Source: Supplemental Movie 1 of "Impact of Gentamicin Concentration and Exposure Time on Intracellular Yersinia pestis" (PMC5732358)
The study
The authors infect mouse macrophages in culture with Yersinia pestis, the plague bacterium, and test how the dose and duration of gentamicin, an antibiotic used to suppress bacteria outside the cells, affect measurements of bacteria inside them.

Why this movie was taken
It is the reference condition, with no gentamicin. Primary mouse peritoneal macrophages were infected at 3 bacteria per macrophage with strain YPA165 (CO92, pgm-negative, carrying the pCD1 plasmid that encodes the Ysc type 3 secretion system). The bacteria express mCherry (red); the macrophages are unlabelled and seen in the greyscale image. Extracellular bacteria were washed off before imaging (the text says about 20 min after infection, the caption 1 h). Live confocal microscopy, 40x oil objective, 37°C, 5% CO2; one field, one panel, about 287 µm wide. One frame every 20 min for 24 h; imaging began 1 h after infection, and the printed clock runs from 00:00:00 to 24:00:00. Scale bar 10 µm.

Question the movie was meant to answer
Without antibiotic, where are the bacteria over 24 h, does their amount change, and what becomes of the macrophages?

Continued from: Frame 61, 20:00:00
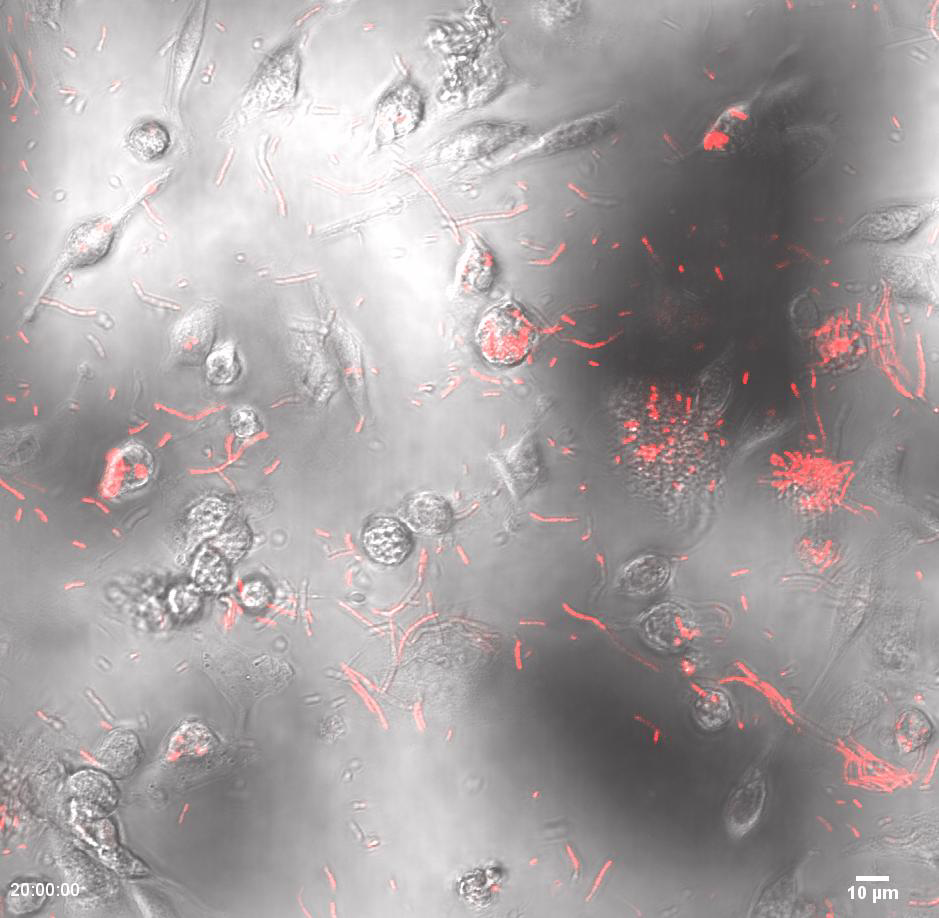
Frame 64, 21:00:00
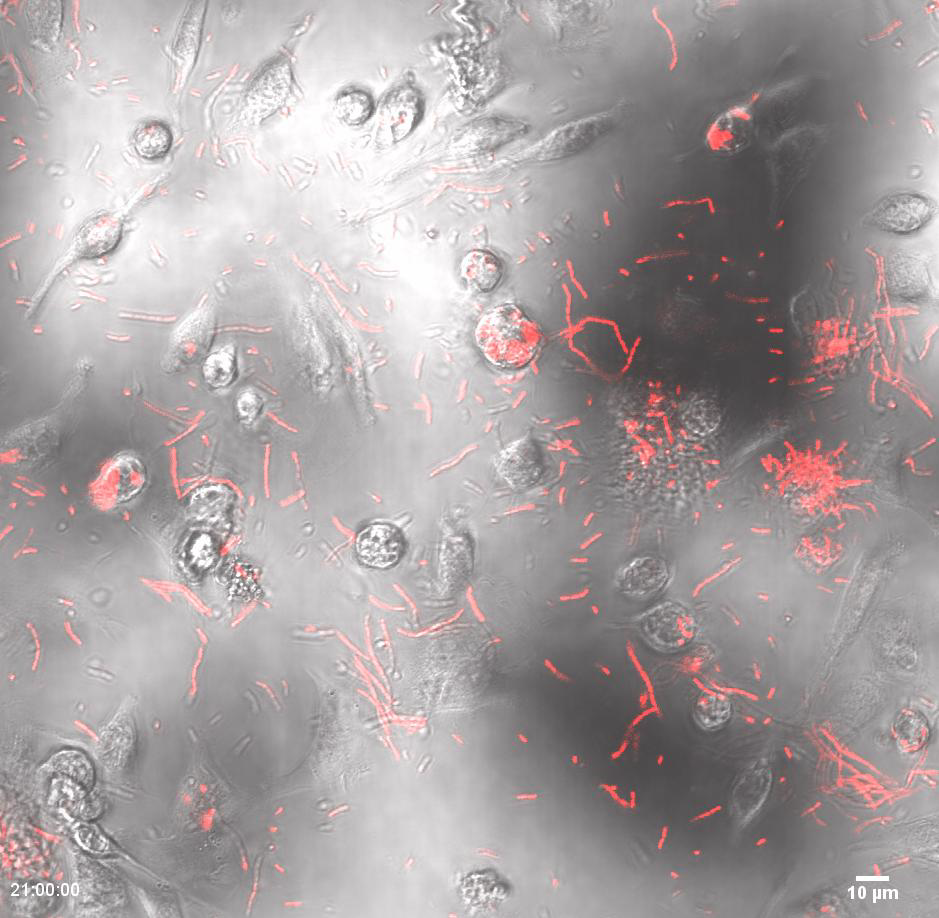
Macrophages around the refractile group are meeting different fates as free *Y. pestis* continues to multiply. A small round macrophage there has chains pressed against its edge at 20:00 and is smooth until 20:20; it becomes knobbly, with some mCherry over it, at 20:40 and is a shrunken cluster of granules by 21:00. This rapid fragmentation suggests apoptosis-like blebbing, and contact with outside bacteria could have triggered it. In other work YopJ causes macrophage apoptosis, though the CO92 form is less active than that of strain KIM (PMC3080847); nothing here identifies the pathway.

The rod-packed body regains its mCherry at 20:20, so its dark phase was a change of focus. It then detaches, moves about 23 µm by 20:40 and is gone by 21:00. A failing or dead host can thus disperse bacteria as a clump.

Chains beside the loaded central sphere extend into an angular loop, while short rods multiply in the upper spaces, fitting growth plus drift. Yet one infected host flattens and crawls with its bacteria, and a rounded cell without obvious mCherry re-elongates, so contraction remains reversible in some cells.

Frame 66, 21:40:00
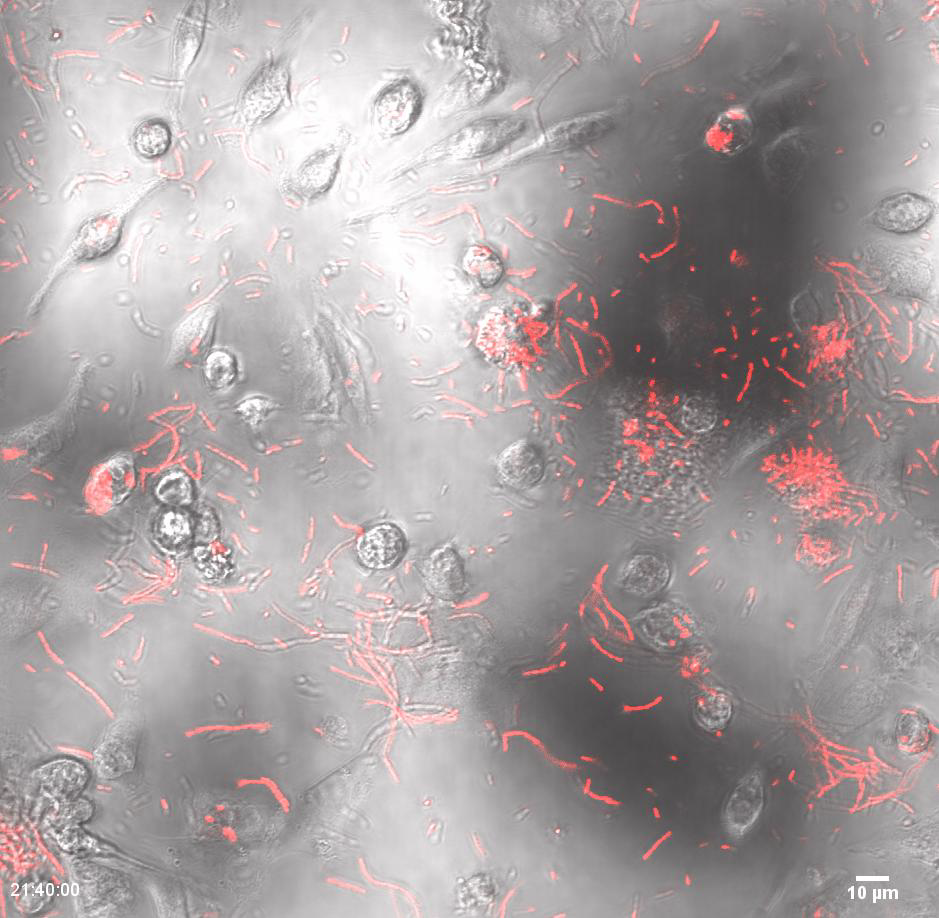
Host containment fails abruptly in the loaded central macrophage. At 21:20 it still has a continuous, slightly angular outline and is filled with *Y. pestis* almost edge to edge, but by 21:40 its outline is ragged and rods radiate from it. This fits rupture within 20 minutes and release of a replicating load, though many rods still cling to the remains. Whether Yop-driven death or bacterial crowding broke the cell is unresolved.

Chains continue to lengthen and fold: the loop beside that host rounds out and then becomes a tangle, while the network on the spread macrophage reaches farther beyond its margin. New short rods beside the right-hand clusters probably combine shedding, growth and drift.

In the refractile group, a broad granular cell shrinks to a bright sphere by 21:20, next to the fragmenting host, suggesting another failing macrophage. By contrast, a round macrophage in the upper group moves away by 21:20 and elongates by 21:40, so some cells retain working motility amid the bacterial growth.

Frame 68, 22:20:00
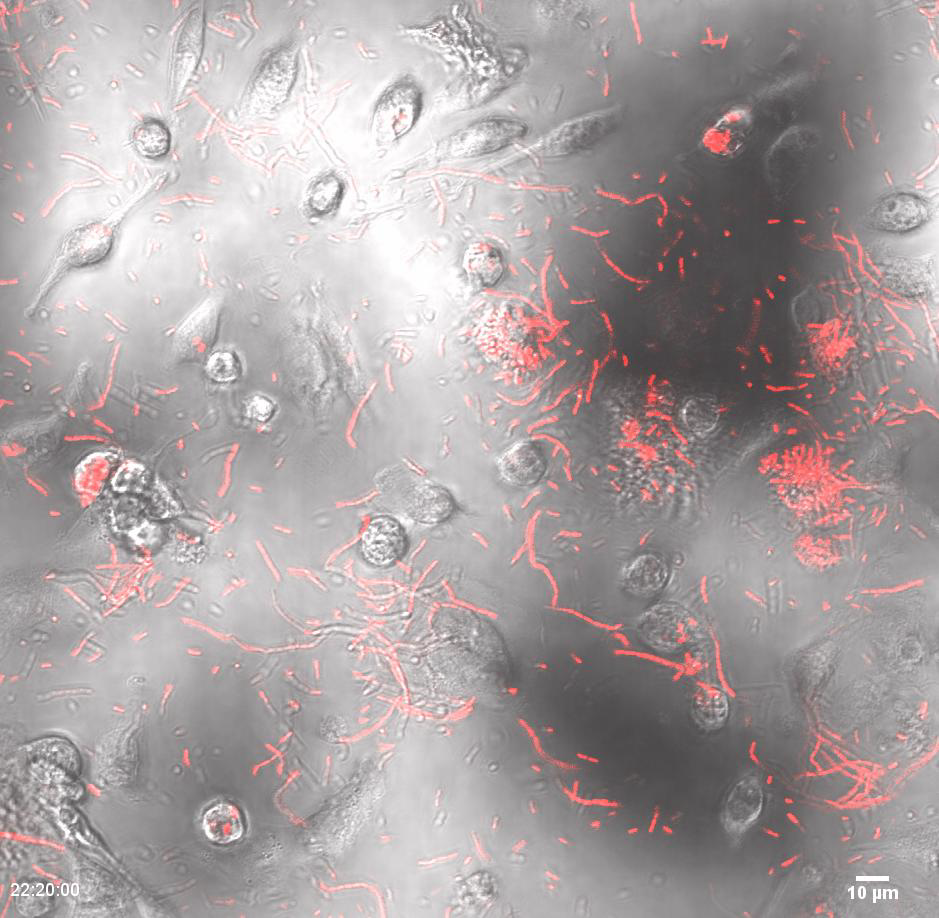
Extracellular *Y. pestis* keeps growing as macrophages round up or fall apart around it. Near the bottom, a flat infected host draws in by 22:00 and is a refractile sphere by 22:20, still holding mCherry patches. That host may fail next, although earlier rounding was sometimes reversible. A round infected host at lower right becomes ragged by 22:00 and then loses its outline, fitting lysis. The fragmented host beside the refractile group fades to a pale granular remnant, probably as its membrane integrity fails, while the packed infected cell comes to touch the group.

The ruptured central host sheds no sudden cloud; its rods stay clumped while longer chains fringe it, suggesting local growth and adhesion. The spread macrophage's edge becomes sharper and more rounded beneath its chains, possibly an early retraction.

A neighbour without obvious mCherry crawls about 20 µm and extends a broad lamella, so motility persists. The upper-group cell that had re-elongated contracts again. The left-edge packed body loses most mCherry at 22:20, but its granular bulk remains, so a focus change is possible.

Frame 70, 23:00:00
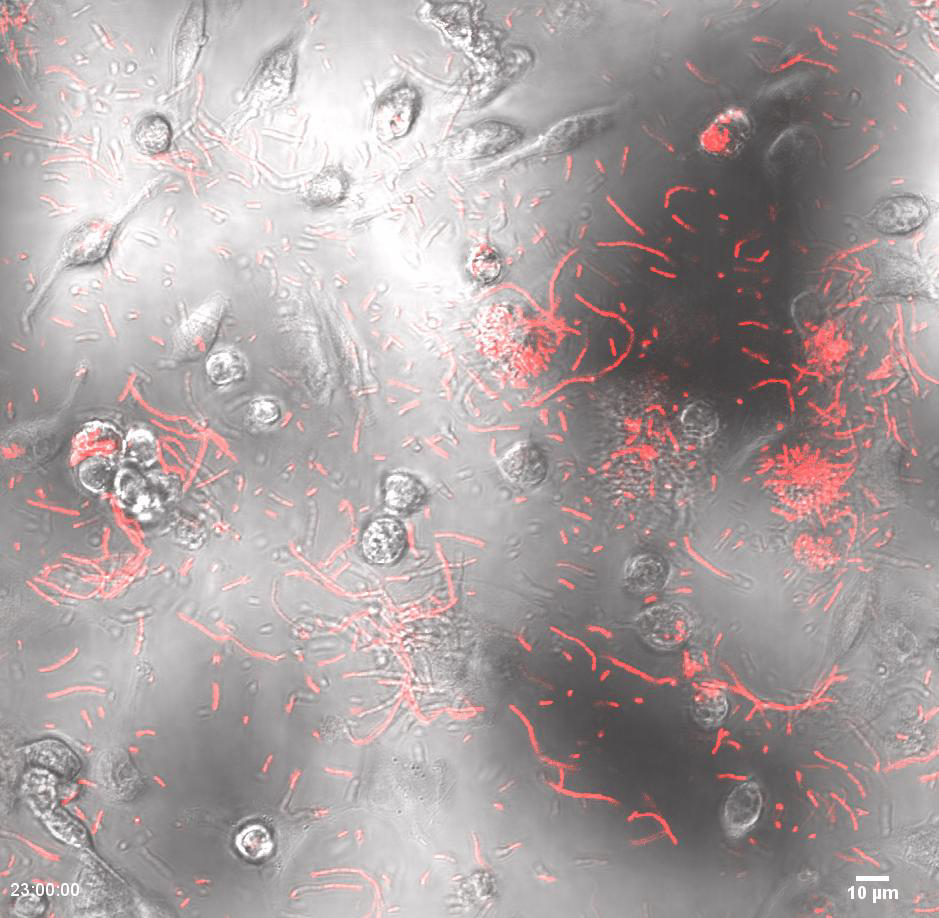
Free *Y. pestis* is now overrunning the macrophages it has bound to. The spread macrophage that carried the chain network pulls into a granular dome by 22:40, extending the suspected retraction. At 23:00 its margin is blurred beneath the chains, but granular body remains between them, so a change of focus is a better reading than lysis. Its flat neighbour without obvious mCherry rounds within 20 minutes, so contact with extracellular bacteria may suffice, perhaps through injected Yops.

Chains lengthen into bundles below and beside the refractile group, and a long arc sweeps from the ruptured central host. The lower-right tangle instead loosens and largely disperses, so even persistent aggregates are only weakly held.

The refractile group resolves into several tight spheres, while a small infected cell above the ruptured host shrinks, suggesting further failing hosts. The sphere near the bottom shifts about 11 µm and its mCherry dims, through focus or bacterial loss. Several spindle-shaped macrophages in the upper group still hold their form.

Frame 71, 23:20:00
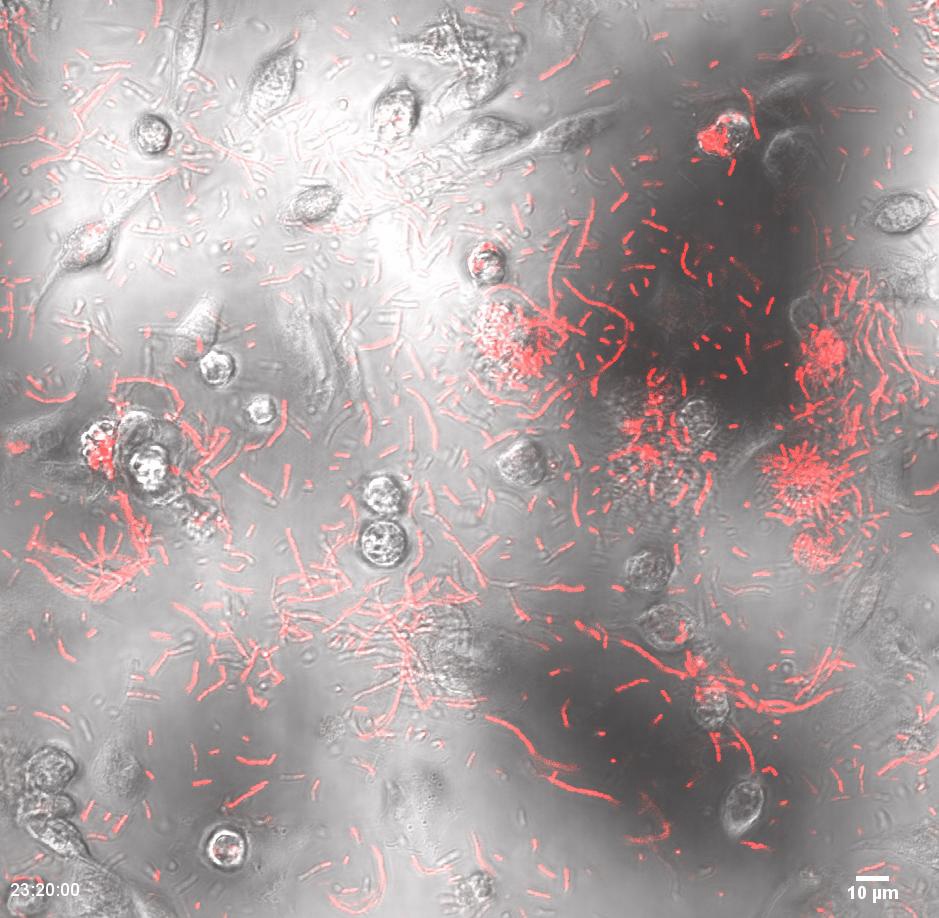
The packed infected macrophage in the refractile group is now breaking up. At 23:00 it was a smooth sphere with a band of mCherry, but by 23:20 it is a knobbly cluster with bacteria in separate clumps. This resembles its neighbour's fragmentation at 20:40 and fits apoptosis-like blebbing, though the death pathway remains unidentified. The upper-right loaded host also loses its even outline, and its bacteria bulge from one side, suggesting failing containment.

Extracellular *Y. pestis* keeps filling the spaces between hosts. Between the refractile group and the chain network, a long chain and sparse rods give way to a dense, angular tangle, while the bundle below the group opens into a fan and the central host's arc shortens. Chains probably lengthen, kink and separate into shorter pieces, but so rapid an increase also needs drift or settling.

A rounded signal-free macrophage in the upper group elongates again, so contraction is still reversible there.

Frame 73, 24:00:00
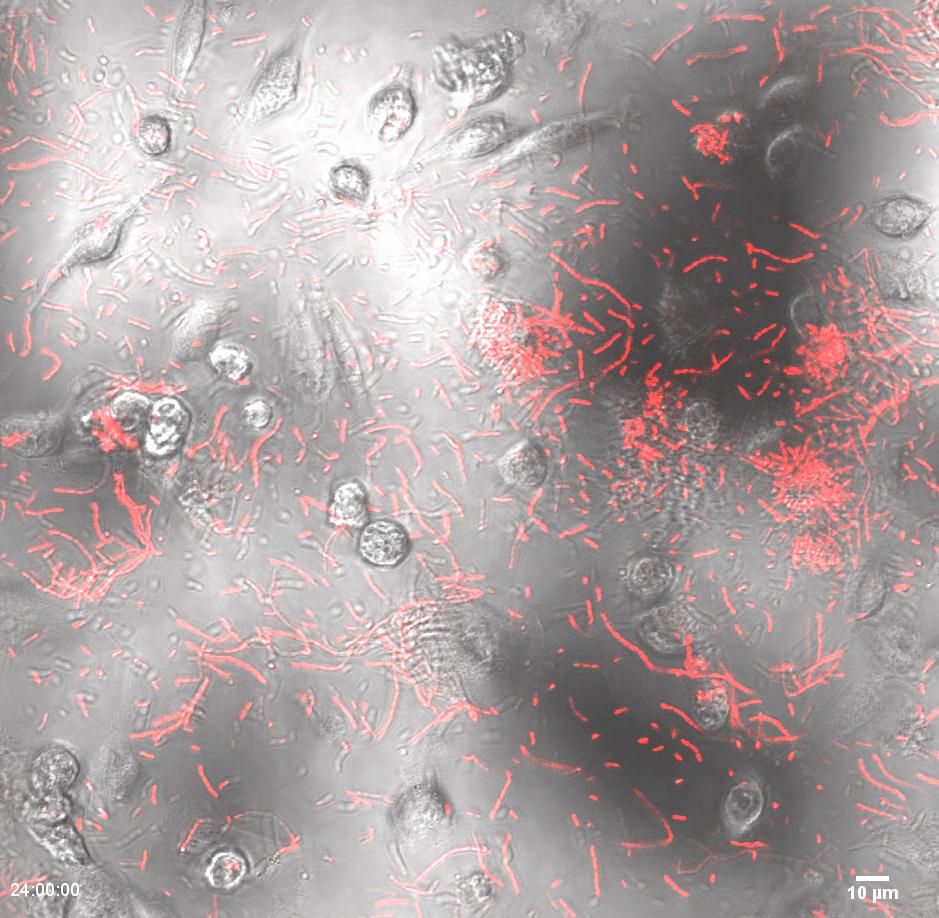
By 24 hours *Y. pestis* is mainly an extracellular population, and infected hosts are still failing. Total mCherry is about 20 times its starting level and has roughly doubled in the last three hours. The packed host in the refractile group stays knobbly at 23:40, then loses its granular body by 24:00, leaving a bare mCherry clump. The upper-right loaded host and the small infected cell above the ruptured one also lose their outlines, fitting lysis, although the small cell blurs first and may have left focus. One of two paired spheres turns lumpy by 23:40, with mCherry at its edge, suggesting blebbing.

Chains join across the open spaces, probably through growth and drift. The spread macrophage keeps a rounded body beneath aligned rods, though its viability is unclear.

The upper-group macrophage that had elongated moves and rounds again, while several spindle-shaped neighbours persist. Without gentamicin, then, bacteria shed by or growing outside hosts would dominate any whole-well count intended to measure intracellular survival.

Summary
Macrophages take up *Y. pestis* into phagosomes that normally kill. In other work, the bacterium survives in a modified vacuole and begins replicating there at about 8 h (PMC5821078), and uses Yop proteins to block further uptake and kill hosts. For roughly the first nine hours, bacteria stayed mostly with macrophages, which crawled carrying them. Clusters tightened or enlarged modestly, total mCherry roughly doubled by 07:00 and then levelled off, and early rounding often reversed. Single free chains drifted through at 06:20 and 07:00, a longer one lay near the bottom by 10:00, and two infected hosts then began losing containment. Free bacteria were scattered by 15:00 and rose steeply from about 16:20, too fast for division alone, so shedding and drift probably added. By 18:40 some chains exceeded 50 µm. Chains on one spread macrophage grew into a network without visible engulfment, while loaded hosts swelled, fragmented or ruptured, most clearly the central one between 21:20 and 21:40. Macrophages without obvious mCherry also rounded, though some re-elongated. By 24:00, extracellular chains filled most spaces, yet several spindle-shaped macrophages persisted.

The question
The movie answers partly, but its main trend is clear. Bacteria are mostly host-associated at 00:00, appear outside occasionally from 06:20 and regularly by 10:00–12:00, and dominate outside in the last hours. Total mCherry is about twice its starting level at 07:00–12:00, 2.5 times at 15:00 and 20 times at 24:00; the late rise is one doubling per three hours or so, matching one tracked free chain. Macrophages diverge: many loaded hosts round, fragment or lose their outlines (21:40, 23:20, 24:00), while others remain intact. One focal plane cannot separate engulfed from attached bacteria. Without a death marker or uninfected control, the cause of host loss is unresolved. In the paper's companion movie of a strain lacking pCD1, bacteria also multiply but stay almost wholly with their hosts, with one tuft emerging at 23:00. That fits a role for the Ysc system, but the field starts with far fewer bacteria. Free chains precede visible host breakdown here, so unwashed bacteria are a plausible first source, with escapees adding later.

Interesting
Some rod-shaped bodies show little or no mCherry, from 09:40 and many late. Bacteria may lose or weakly express the reporter, so fluorescence would undercount them. I am fairly sure of the mismatch, but not its cause, since focus could contribute. Staining with anti-*Yersinia* antibody in z-stacks, and plating for reporter loss, would test this.

Hosts fail differently: the central sphere releases radiating rods within 20 minutes, while the packed host in the refractile group (23:20) and two lightly labelled cells (19:20, 20:40) become knobbly. These may be separate death routes, such as membrane rupture and apoptosis. Confidence is moderate for the shapes, low for the routes, and CO92 YopJ is a weaker apoptosis inducer than that of KIM (PMC3080847). Faster imaging with propidium iodide and caspase reporters, using YopJ mutants, would help.

Macrophages without obvious mCherry round late, sometimes reversibly. External bacteria might inject Yops, or depleted medium might stress cells. Confidence is low on cause. A Yop-translocation reporter, Ysc-deficient bacteria and conditioned medium would separate these.

